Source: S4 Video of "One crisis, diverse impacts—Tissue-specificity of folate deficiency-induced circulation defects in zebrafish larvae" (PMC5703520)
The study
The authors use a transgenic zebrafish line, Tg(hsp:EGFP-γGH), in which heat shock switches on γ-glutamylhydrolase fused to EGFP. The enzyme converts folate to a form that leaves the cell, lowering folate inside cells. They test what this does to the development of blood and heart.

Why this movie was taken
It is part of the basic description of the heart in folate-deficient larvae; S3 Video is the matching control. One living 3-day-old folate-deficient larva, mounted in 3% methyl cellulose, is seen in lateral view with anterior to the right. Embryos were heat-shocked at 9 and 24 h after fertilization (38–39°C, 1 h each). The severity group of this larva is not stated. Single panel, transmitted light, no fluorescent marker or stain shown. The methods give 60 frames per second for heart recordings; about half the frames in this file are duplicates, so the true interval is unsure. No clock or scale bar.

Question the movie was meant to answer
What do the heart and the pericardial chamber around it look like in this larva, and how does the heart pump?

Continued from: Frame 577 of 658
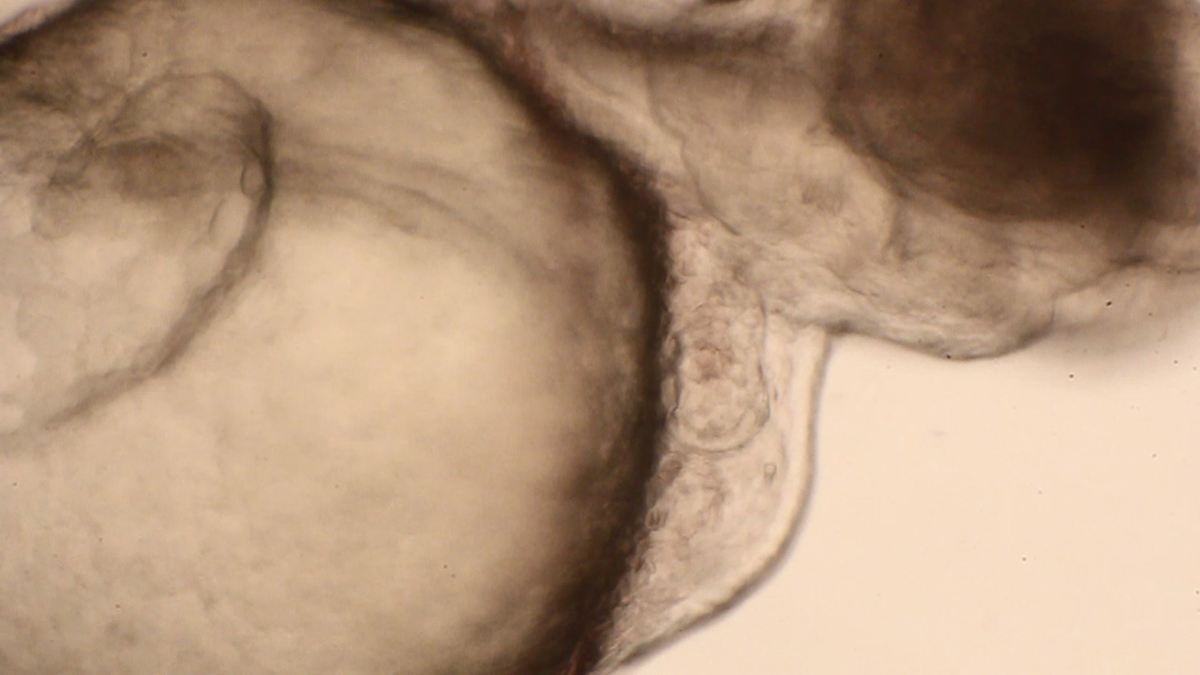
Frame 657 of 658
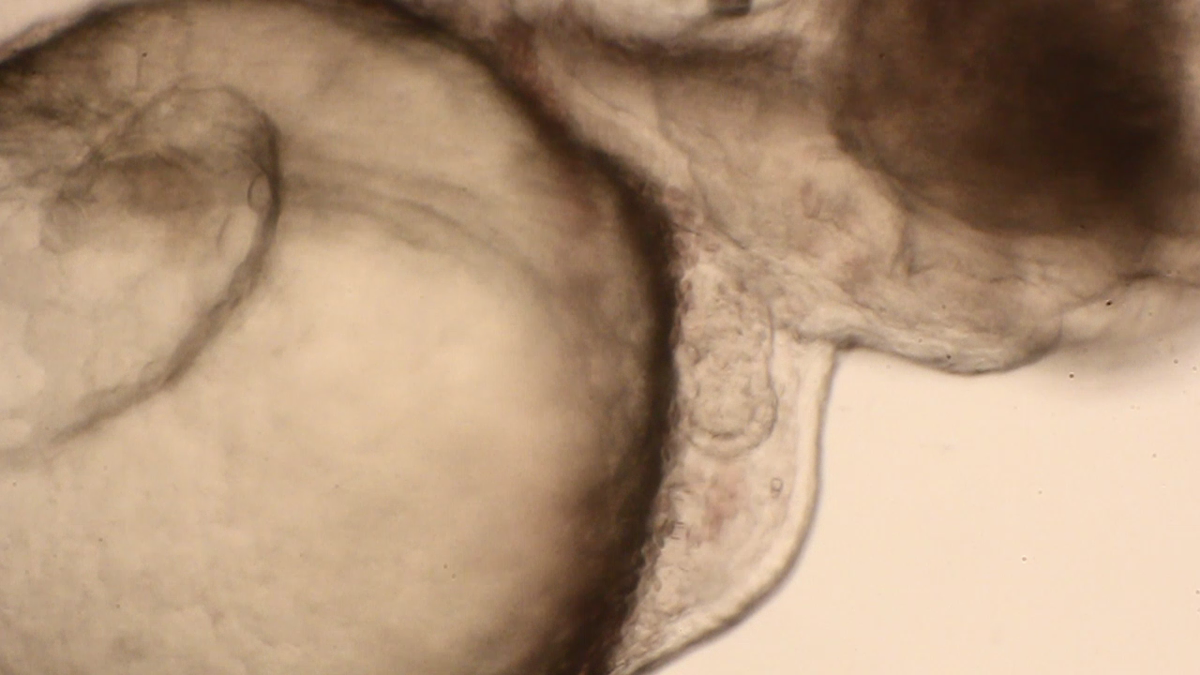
The heart ends the movie in the same regular cycle: the contracted ventricle with blood pooled below it recurs 22 frames apart, and the filled state of frame 577 returns at frame 643, three cycles later.

In this last beat, blood rises beneath the jaw-side half of the ventricular tip, and within about three frames tint is in the relaxing lumen. It concentrates mid-lumen and dorsally, then leaves dorsally over roughly eight frames. Meanwhile the next blood collects beside the yolk and shifts beneath the tip, presumably as the atrium fills and begins contracting. The ventricle is pale while still broad, before its tip draws up, which supports cell-poor plasma making up part of its contents.

The spot beside the yolk stays put through the cycle, so it is probably an attached cell. In the last few frames the yolk and pericardial wall jerk ventrally while the eye and head stay still, so the larva probably makes a small body movement; this is not part of the heartbeat.

Overall, a narrow heart pumps sparse-looking blood rhythmically and mostly forward inside a chamber shallower than the control's; whether folate loss alone causes this cannot be told from one larva.

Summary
The larval heart pumps blood in series. Venous blood collects beside the yolk in a ventral compartment, probably the atrium, crosses into the elongated chamber above, probably the ventricle, and leaves dorsally toward the gill arches. Blood pools beneath the contracted ventricle (frame 1), enters as the wall relaxes (by frame 7), and its red cells move dorsally while the chamber is still extending (to about frame 11). The wall then shortens and thickens (about frames 13–23) while the next batch gathers below. The tint passes in this order in every part of the movie, with no visible reverse wave.

The movie holds 30 beats of 21.9 frames each, without a pause or dropped beat, so pacing and chamber coordination stay stable. At the stated 60 frames per second this would be about 165 beats per minute, but the duplicated frames make that uncertain. The control heart takes 23.0 frames per beat, so if both files share a time base, this heart is not slow.

The pericardial chamber does not visibly grow. The larva drifts slowly as a whole from about frame 100 onward; this drift, rather than a cardiac change, explains the kymograph's gradual darkening. In the last few frames the yolk and pericardial wall also move ventrally while the head stays still.

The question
The movie answers this partly. The pericardial chamber is a narrow strip squeezed between a large yolk and the jaw. If magnification is equal, its depth from yolk toward jaw is less than half the control's, and its lateral area about three quarters, so enlargement or edema is not supported. The dorsal pair of movies shows the same narrowing in the folate-deficient larva. The heart is narrow and elongated along the yolk, with its chambers apparently stacked (frames 1, 125, 657); the control ventricle is broad and oblique in a deeper chamber. It beats regularly, with alternating filling and ejection (frames 1–23, repeated to 657), and moves pale blood mostly forward. The beat-to-beat swing in blood tint inside the ventricle is about 40 percent of the control's, which fits fewer red cells, a thinner lumen, or both.

Chamber identity, valve function, leakage and stroke volume are not resolved in this single plane. Without a scale, a secure time base or more larvae, I cannot say how much output is reduced, or whether the shape comes from folate loss rather than heat shock or the larva's position.

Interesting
1. Red cells and plasma seem to fill the ventricle unevenly. The tip turns pale while the chamber is still lengthening (frames 9–11, 467–471, 577, 643–649), which could mean few red cells riding in a central stream. Moderately sure; focus could contribute. Test with labelled red cells and fast light-sheet imaging, plus cell counts.

2. Blood enters beneath the jaw-side half of the ventricular tip (frames 3–5, 463–465, 571–573, 637–639), suggesting an atrioventricular canal near the tip and a heart that is compressed or incompletely looped. Blocking folate metabolism with methotrexate gives linear or incompletely looped zebrafish hearts (PMC3410756). Low to moderate confidence, because chambers may overlap in depth, and the folate-deficient larva filmed from above shows side-by-side chambers. Test with chamber-specific myocardial reporters and an endocardial reporter, comparing larvae with folate rescue and heat-shocked non-transgenic siblings.

3. A dark clump lies at the ventricle's yolk-side edge by about frame 125, shifts away from the yolk by about frame 255 and is gone by about frame 311; later spots lie below the tip. Cells may lodge in slow flow, or attached cells may leave focus. Low confidence. Test with red-cell, thrombocyte and macrophage reporters imaged in three dimensions.

